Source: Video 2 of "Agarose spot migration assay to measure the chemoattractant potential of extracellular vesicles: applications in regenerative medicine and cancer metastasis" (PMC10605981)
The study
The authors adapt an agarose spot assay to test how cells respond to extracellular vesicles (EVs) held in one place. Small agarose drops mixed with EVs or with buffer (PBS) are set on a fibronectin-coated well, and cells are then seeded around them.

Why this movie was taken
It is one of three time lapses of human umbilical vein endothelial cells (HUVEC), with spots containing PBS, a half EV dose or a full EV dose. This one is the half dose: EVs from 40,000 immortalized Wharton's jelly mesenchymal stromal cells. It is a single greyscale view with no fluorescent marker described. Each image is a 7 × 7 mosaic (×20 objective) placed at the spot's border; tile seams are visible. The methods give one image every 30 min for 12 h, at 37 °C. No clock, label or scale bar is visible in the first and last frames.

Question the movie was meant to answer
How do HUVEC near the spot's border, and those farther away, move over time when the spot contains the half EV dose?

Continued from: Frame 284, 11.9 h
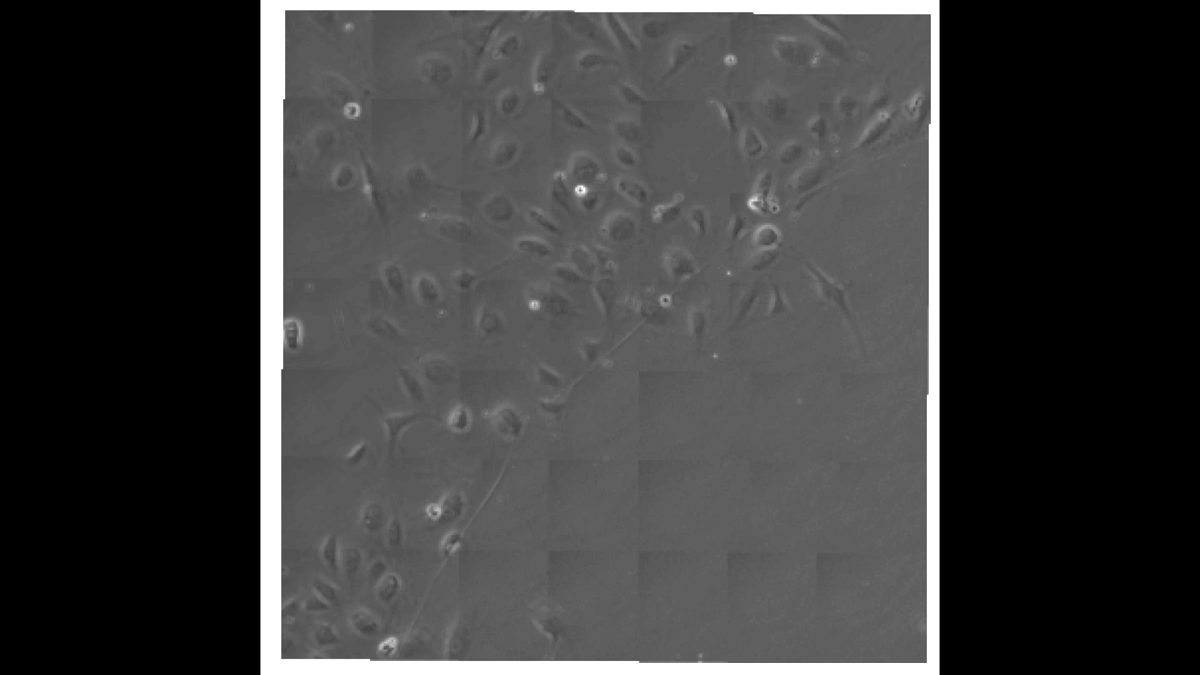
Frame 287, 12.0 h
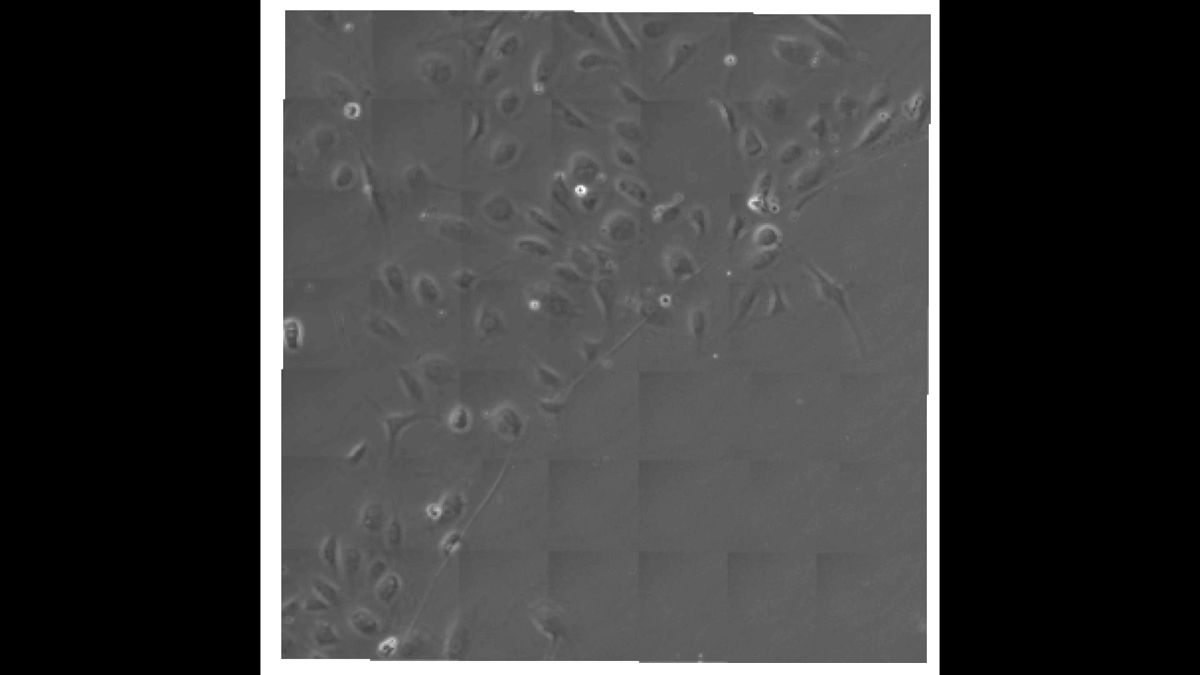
The endothelial cells show no change over this last interval: the long spindle leading under the gel, its two presumed daughters, the rim cells and the distant cells all keep their outlines and places. As before, this is probably the final recorded time point held over several frames, not a halt in crawling. The bright round cell just inside the upper rim therefore stays unresolved between mitosis and detachment.

This final state shows a small group of cells inside the spot, most within a few cell lengths of the border, while its deeper area remains empty. Some of that group probably arose by division inside, so their number overstates how many cells crossed. Cells farther away still point in mixed directions. The half EV dose thus coincides with shallow, intermittent entry near the edge, but whether EVs drive it depends on comparison with the PBS and full-dose spots.

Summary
HUVEC crawl on fibronectin by protruding lamellipodia, gripping through integrins and contracting the rear forward. They probably enter the spot between the agarose and the coated floor, as cells do in related agarose-spot assays (PMC5430824). At 0.0 h separate, spread cells surrounded an empty spot, already crowded near parts of its border. Until about 2.9 h they crawled individually, and most that reached the rim turned along it, as contact guidance would predict, while one ragged cell began to cross at the border's lower end. The first complete entry, at the upper rim, came by 3.1 h; that cell fell back to the rim by 6.1 h, when the lower-end cell and a mid-border cell were inside. From about 6.1 to 8.9 h entry spread to several sites. Cells inside then alternated stretching, branching and contracting, with short advances. The leading upper cell went deep; near the lower border a second deep cell came from beyond the view while the lower invader drifted back toward the edge. Mitosis continued outside, and probably occurred inside by 11.4 h. At 12.0 h about eight cells occupied the spot's margin, while its deeper area stayed empty.

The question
Near the border, HUVEC first followed the edge, then a few went under it: none wholly inside at 0.0 or 2.9 h, a few just inside at 6.1 h, several at 9.4 h and about eight at 12.0 h, mostly within about four cell lengths of the rim. Farther away, cells crawled, reoriented and divided without a common heading: about a thousand tracked steps beyond four cell lengths gave no net drift toward the spot, so no long-range response is evident. In the companion PBS movie, with as many images, I see cells line the edge but none enter; in the full-dose movie many more cross, earlier and deeper. Entry thus rises with EV dose, as expected if EVs recruit HUVEC, which other work with these vesicles reports (PMC9455930). It is one movie per condition, and edge shape, crowding and focus differ, so the EV effect is supported but not proven. The movie holds 40 distinct images; if they were 30 min apart, as the methods state, it spans about 19.5 h and the label times are compressed. Re-stitched lower tiles make depths there approximate.

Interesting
1. Division probably adds cells inside the spot. By 11.4 h a flat cell there had rounded and been replaced by two bodies, which later separated and spread. Counts would then overstate invasion. I am fairly confident; a nuclear label with lineage tracking, or blocking division, would test it.

2. Entry began slowly, then occurred at several separate places, but never in the PBS movie. Gradual EV release, rising crowding or loosening of the gel edge could each set the delay; the empty PBS spot makes crowding alone less likely. Varying cell density and EV dose, with labelled EVs and beads marking the edge, could separate them.

3. Invaders often stretched both ways along one axis while their bodies barely moved, as the leading cell did at 11.9–12.0 h. Competing adhesions, confinement beneath agarose or a weak cue could cause this. Confidence is moderate for the shape and low for the mechanism. Paxillin and actin imaging at one-minute intervals, under gels of different stiffness with and without EVs, would test it.

